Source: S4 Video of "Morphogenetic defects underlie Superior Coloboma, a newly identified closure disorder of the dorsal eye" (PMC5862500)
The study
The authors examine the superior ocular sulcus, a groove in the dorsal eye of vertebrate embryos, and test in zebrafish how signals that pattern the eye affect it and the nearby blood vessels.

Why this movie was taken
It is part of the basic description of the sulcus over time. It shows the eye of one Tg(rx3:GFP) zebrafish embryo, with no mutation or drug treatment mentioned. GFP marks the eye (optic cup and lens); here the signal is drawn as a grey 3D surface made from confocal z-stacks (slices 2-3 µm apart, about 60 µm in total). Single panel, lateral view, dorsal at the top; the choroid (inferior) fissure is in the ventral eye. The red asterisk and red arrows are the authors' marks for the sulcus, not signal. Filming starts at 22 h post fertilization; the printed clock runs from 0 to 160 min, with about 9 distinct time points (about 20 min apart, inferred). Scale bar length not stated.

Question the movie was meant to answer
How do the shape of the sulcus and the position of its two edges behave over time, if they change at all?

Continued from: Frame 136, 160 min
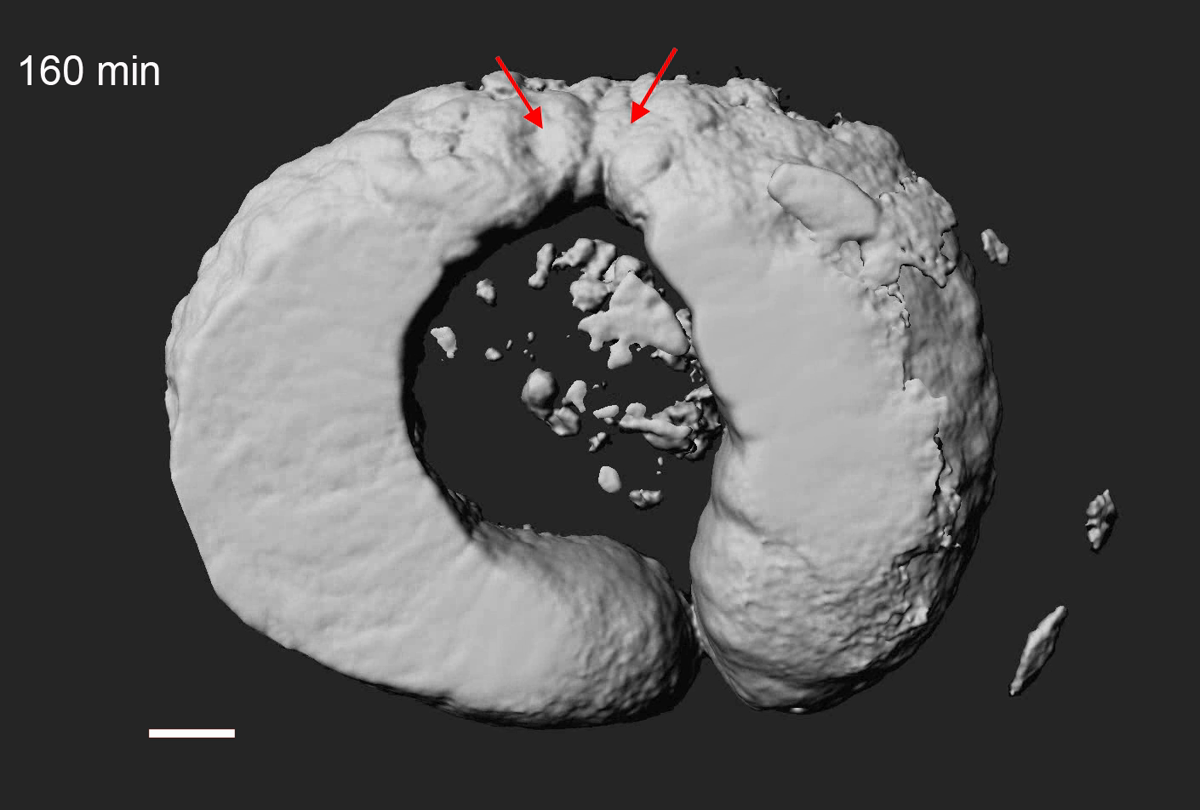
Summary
The optic cup is a folded neuroepithelium around the lens, open ventrally at the choroid fissure and dorsally at the superior ocular sulcus. Both gaps can give vessels a route; in other work, BMP dorsally and Hedgehog ventrally pattern this axis. Neither signals nor vessels are visible here. At 0 min the sulcus is a wedge-shaped valley, wide at the outer rim and narrowing to a deep notch toward the lens, and one lobe overhangs it. It tightens slightly at 20 min, and both shoulders are rounded by 40 min. From 60 min a second crease sets off a knob on the overhanging lobe, and the valley floor broadens until 120 min while the notch flattens. One edge fades from view at 140 min and returns. At 160 min the dorsal inner margin is a smooth arch with a shallow groove between two separated, rounded shoulders. Neuroepithelial cells probably reshape or shift at the margins, but no cells are resolved. The fissure lobes stay apposed, and the whole eye drifts slightly.

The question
Largely answered for this eye. The sulcus is dynamic in shape but stays at the same dorsal site once whole-eye drift is allowed for. Its two edges draw apart rather than approaching and fusing: midway to the rim the floor between them widens from about a quarter of a scale bar to nearly half at 120 min and somewhat less at 160 min, and floor is exposed at a notch where the edges first met. At the outer rim their spacing hardly changes up to 140 min, so mainly the deep, narrow part opens. The authors' dorsal view of the same eye (S5 Video) agrees: a steep-walled notch becomes a broader valley, mostly after 80 min, with one wall sloping back much more than the other. The change is not steady, and the flat face at the edge of the stack shrinks by about a quarter, so tilt or depth drift contributes. One embryo without tracked cells cannot show how far each edge moved, and a groove remains at 160 min, so completion is not shown.

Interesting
1. The rendered lens shrinks at every time point, from about 58% to 25% of the cavity area, while the retinal surface stays largely continuous. Lens cells may be losing reporter GFP, though bleaching or depth could explain it. The loss is clear, its cause uncertain. Test: raw intensities, a membrane marker and an unexposed sibling.

2. The wall of the lobe that overhung the sulcus thins gradually, by about 17% at mid-eye, while the opposite wall does not. Retinal cells may be redistributing unequally between the two sides, perhaps linked to sulcus opening. Confidence is low, since a tilted cut through a curved wall would look similar. Test: track nuclei and measure thickness in 3D sections in several embryos.

3. The lens cavity reaches farther down between the fissure lobes by 160 min, mostly by 120 min, and two small creases on the neighbouring inner margin soften. Ventral epithelium may be smoothing as the cup finishes folding. Confidence is low to moderate; tilt is the main alternative. Test: image membranes and basement membrane, with cell tracking, beside the sulcus and fissure together.

